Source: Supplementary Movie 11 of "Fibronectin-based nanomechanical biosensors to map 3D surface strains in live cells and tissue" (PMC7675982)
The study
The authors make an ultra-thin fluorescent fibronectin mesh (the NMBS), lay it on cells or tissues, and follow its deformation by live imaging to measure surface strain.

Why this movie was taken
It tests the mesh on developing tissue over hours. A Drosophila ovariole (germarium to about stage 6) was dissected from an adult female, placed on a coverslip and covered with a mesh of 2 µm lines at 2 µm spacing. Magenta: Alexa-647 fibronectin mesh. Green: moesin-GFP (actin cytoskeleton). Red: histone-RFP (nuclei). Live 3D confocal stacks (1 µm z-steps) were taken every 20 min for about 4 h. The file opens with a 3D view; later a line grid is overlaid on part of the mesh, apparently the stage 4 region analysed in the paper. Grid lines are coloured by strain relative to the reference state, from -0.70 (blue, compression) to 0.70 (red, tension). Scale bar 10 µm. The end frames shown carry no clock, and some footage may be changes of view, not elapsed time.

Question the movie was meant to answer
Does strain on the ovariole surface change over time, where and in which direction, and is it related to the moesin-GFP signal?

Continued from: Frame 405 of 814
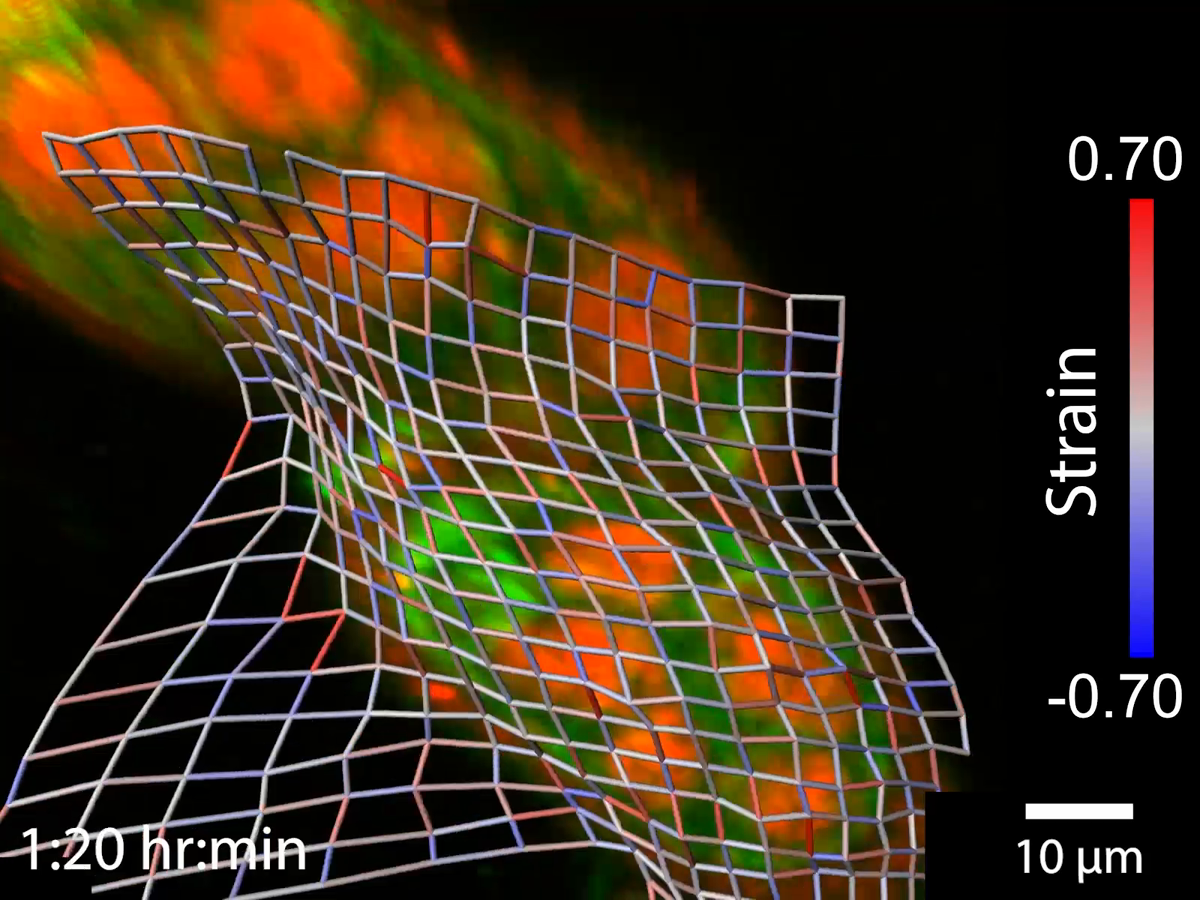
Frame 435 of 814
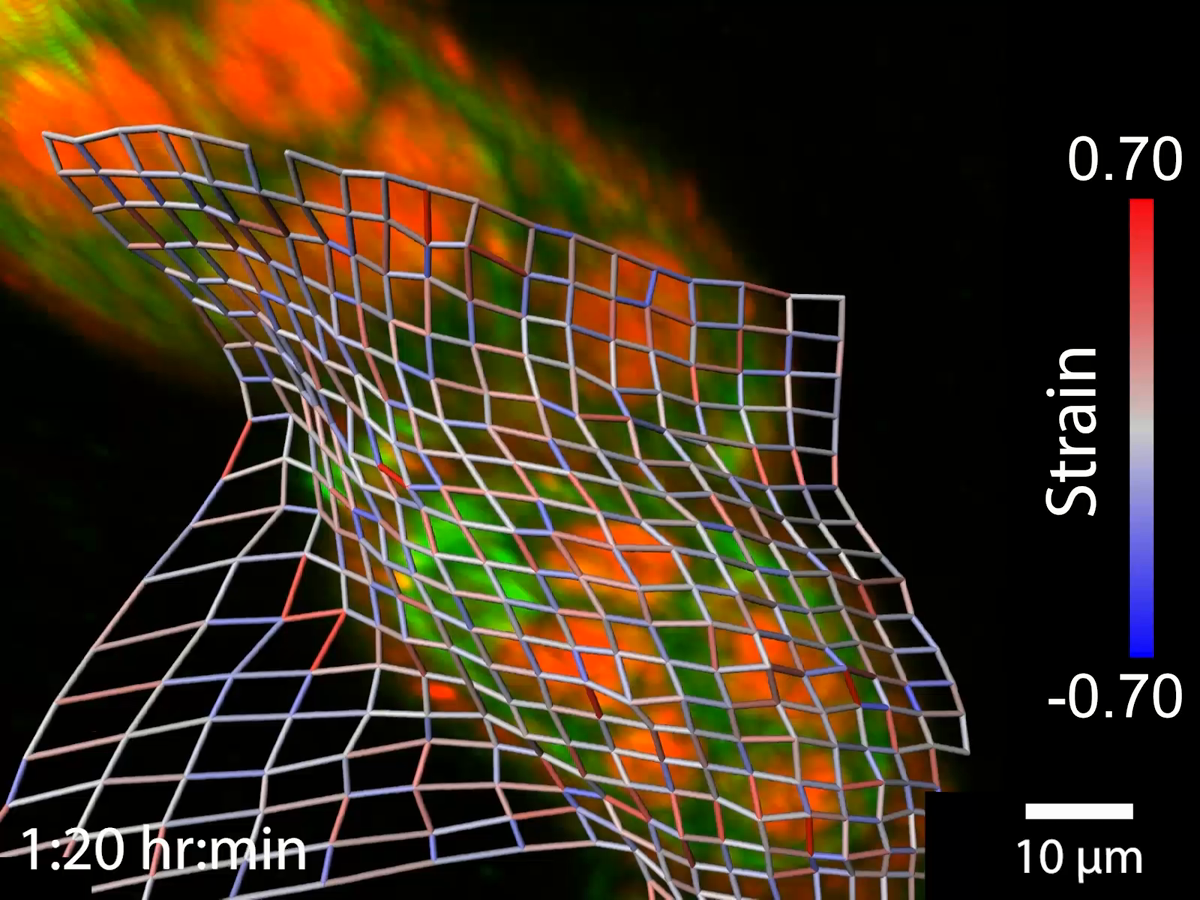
The ovariole is held at the 1:20 sample, so nurse cell nuclei, moesin-GFP and every strain value stay fixed. This adds no evidence that any deformation persists.

The held view shows that the older chamber's near end carries the same signature seen earlier over the smaller chamber: a strongly stretched segment continues in line into a shortened one through a shared node. Displacement of that one node toward the shortened side would explain both, so a small mesh slip or tracking error is at least as likely as a follicle cell changing shape.

One strongly stretched segment also sits at the junction-side margin of the smaller chamber's moesin-GFP patch, which qualifies my earlier description of relaxation there. Its neighbours over the patch are mostly mild and mixed in sign, in both mesh directions. The follicle cell surface above the actin-rich oocyte end therefore shows no coherent shortening or stretch at this time point, though balanced tension could exist without producing strain.

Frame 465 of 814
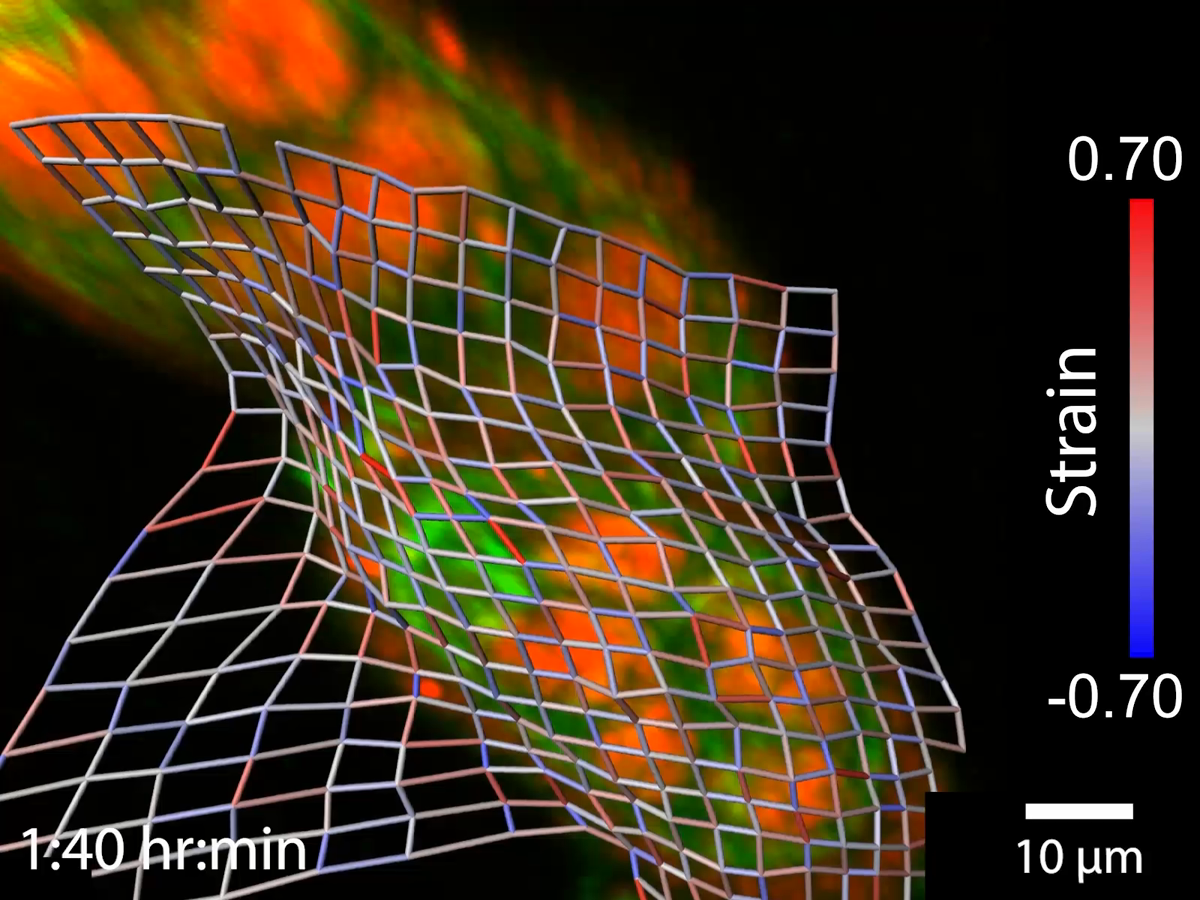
The ovariole surface changes again between 1:20 and 1:40, still in scattered segments, and the 1:40 state is then held. Over the older chamber's near end, the strongly stretched and shortened pair has faded to mild values, as a brief slip or tracking error would.

The smaller chamber behaves a little differently. Stretch at the junction-side margin of its moesin-GFP patch is present in a second sample, and another strongly stretched segment appears at the patch's nurse cell side, both running roughly along the ovariole. A shortened segment running more across it lies between them. Lengthening with narrowing would suit an elongating follicular epithelium, but so few segments, with mixed neighbours, cannot show it.

In the skirt, stretch has eased near the smaller chamber yet persists and spreads slightly at the junction attachment, so tethering there probably shifts as tissue and mesh drift. Nurse cell nuclei keep their arrangement, with no clear rotation.

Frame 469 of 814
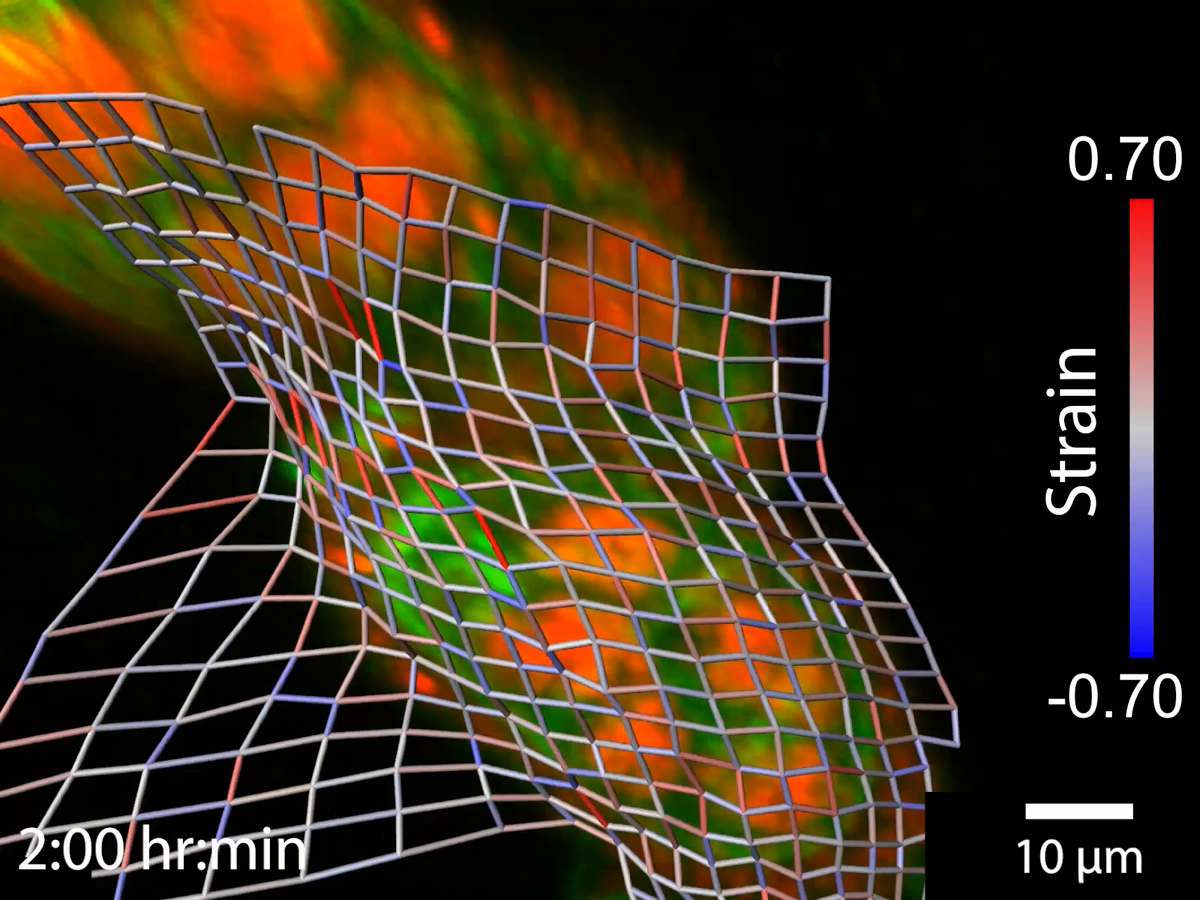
The junction between the two chambers now carries more stretch along the ovariole. By 2:00 two small groups of neighbouring, roughly parallel segments are strongly stretched, one on the older chamber's side and one on the junction's flank beside the skirt. Neighbours stretching together are harder to blame on one misplaced node. The mesh and tissue toward the older chamber also shift by about 2 µm, somewhat more than the far end of the smaller chamber, so a slight separation or tilting of the chambers could pull on the narrow surface between them. Still, strongly shortened segments meet one stretched segment at its end, so local slip or tracking error probably contributes.

At the nurse cell side of the smaller chamber's moesin-GFP patch, stretch persists into a second sample, while stretch at the junction-side margin has eased. The patch itself keeps its form, so strain there changes without an obvious actin redistribution. Nurse cell nuclei keep their arrangement.

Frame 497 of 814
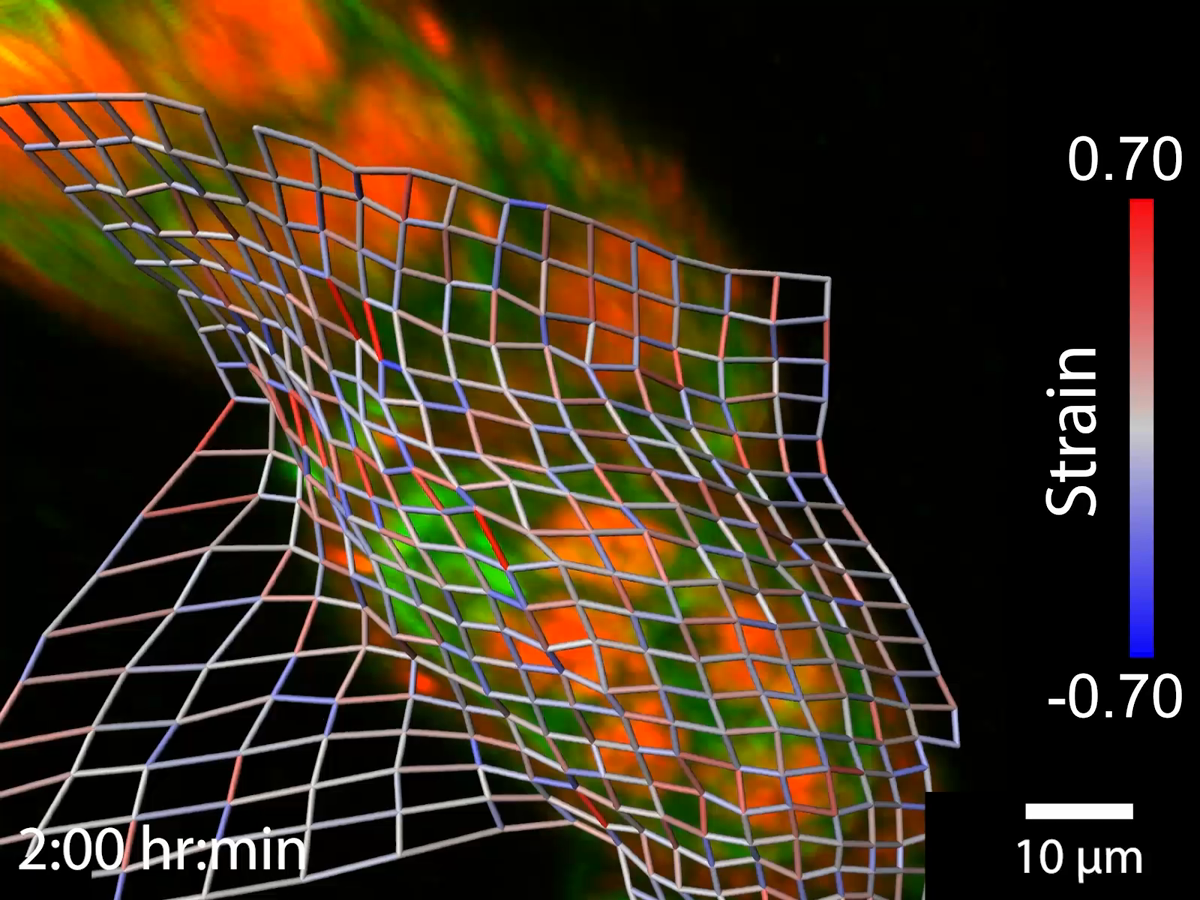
The ovariole is held at the 2:00 sample, so nurse cell nuclei, the moesin-GFP patch and every strain value stay fixed, and nothing here shows whether the junction stretch lasts.

The strongest stretch now lies mostly in segments running along the ovariole, while those crossing it are mostly mild. That direction would suit slight separation or tilting of the chambers. However, the same segments dip steeply at the junction, where depth errors from 1 µm z-steps would also change their measured length most.

At the smaller chamber, the stretched segment on the nurse cell side of the moesin-GFP patch runs in line into a shortened one, so its persistence could be one node lasting out of place rather than follicle cells lengthening. A stretched segment also remains at the patch's junction-side margin, so stretch there has not fully eased as I said. Strain over the patch's interior stays mostly mild and mixed, still giving no coherent match with actin.

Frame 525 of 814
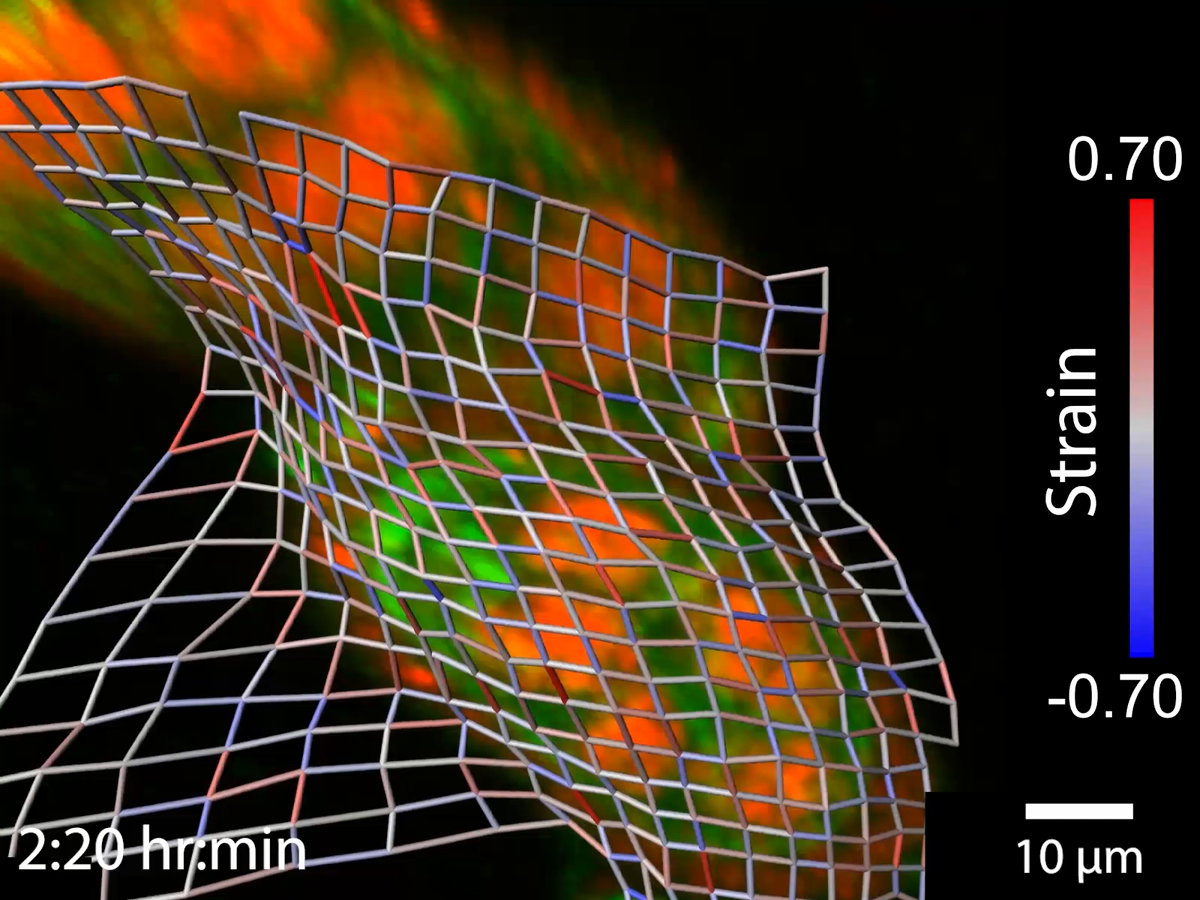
The junction does not build up lasting tension as a whole: by 2:20 the stretched group on its flank beside the skirt has fallen to mild, mixed values, while the older chamber's pair stays stretched for a second sample. The mesh and tissue toward the older chamber move a further 1–2 µm or so, but the smaller chamber's far end barely moves. Continued separation or tilting should have kept the flank taut, so its relaxation weakens that explanation, unless the mesh slipped there. At the skirt's attachment stretch persists, as a pull from the hanging mesh would predict.

Over the smaller chamber's moesin-GFP patch, the strong stretch on the nurse cell side has gone, and one strongly shortened segment now lies at the patch's flank edge. Other stretched segments appear singly over nurse cells, both along and across the ovariole. The patch keeps its form, so actin at the oocyte end shows no matching redistribution; actin in the follicle cells above it is too dim here to judge. Nurse cell nuclei keep their arrangement, without clear rotation.

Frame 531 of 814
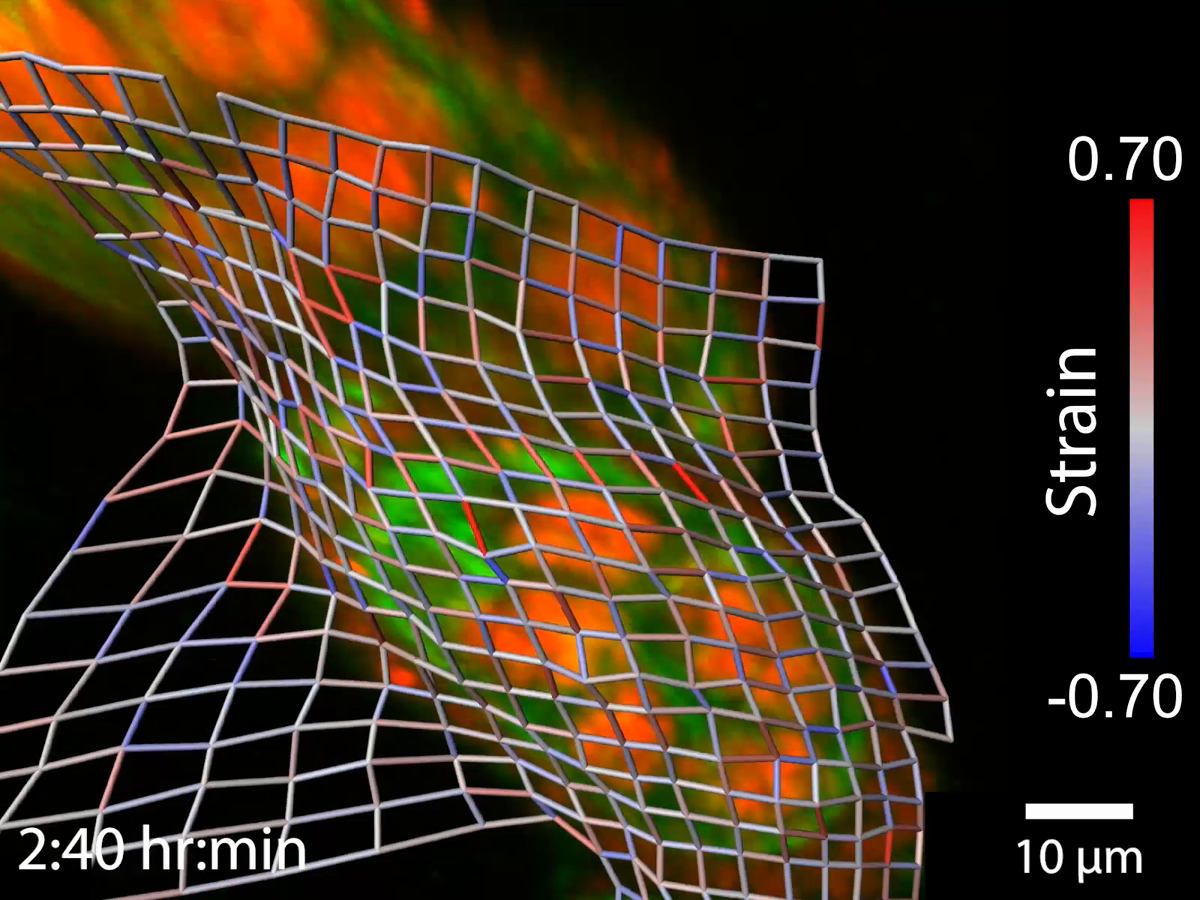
The older-facing end of the smaller chamber now stretches in a more organised way. By 2:40, several roughly parallel segments in a row across that end are lengthened along the ovariole, and the older chamber's pair stays stretched for a third sample. Mesh toward the older chamber moves another 2–3 µm, while the smaller chamber's far end moves less than 1 µm. A row of neighbours is hard to blame on one node, so separation or tilting of the chambers regains support over my last note. An in-line stretched and shortened pair at the patch still looks like node displacement.

Moesin-GFP now extends farther across this end, beside the row. Actin at the oocyte and nurse cell borders, or in follicle cells above them, could be redistributing, but the nuclear pattern also shifts slightly, so tilt or roll could simply expose more cortex; one sample cannot establish a strain–actin link. The skirt's strongest stretch eases at the junction and appears nearer the patch, suggesting that its tethering shifts.

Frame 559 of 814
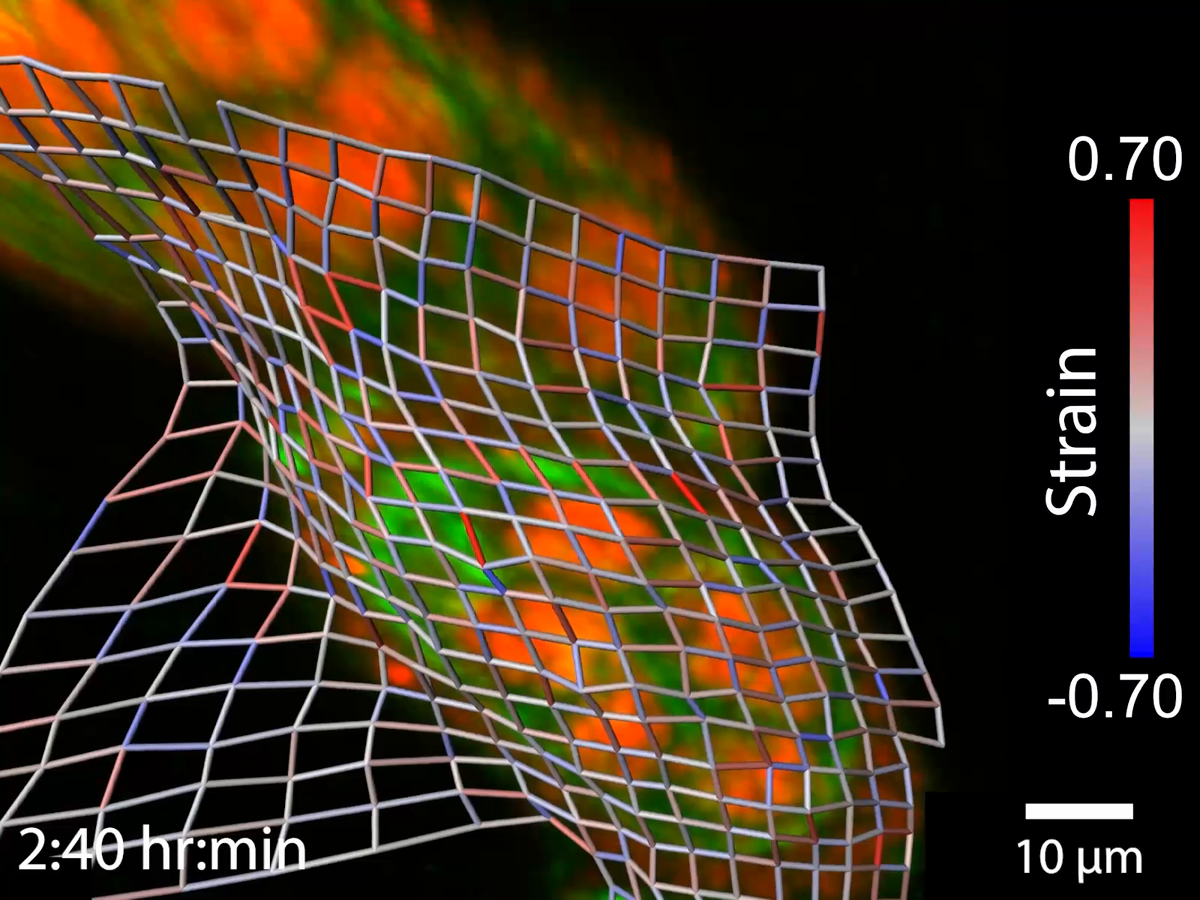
The ovariole is held at the 2:40 sample while the view begins to tilt, so the small sliding of the chamber's nuclei and mesh over the motionless skirt is parallax from tissue standing higher, not growth, rotation or contraction. Every segment keeps its strain value, so whether the stretch across the smaller chamber's older-facing end lasts stays open.

The row of stretched segments only partly matches the actin. Several members cross the moesin-GFP band between the junction and the nearest large nurse cell nucleus, where posterior follicle cells and perhaps oocyte cortex lie, but the most strongly stretched one sits beyond the brightest moesin-GFP, toward the far flank. A pull along the ovariole from the older chamber would fit that better than stretch set by local actin.

Even this slight tilt makes moesin-GFP more visible along the junction's skirt-side flank, which strengthens the caution that its wider extent at 2:40 could come from tissue tilt rather than actin redistribution.

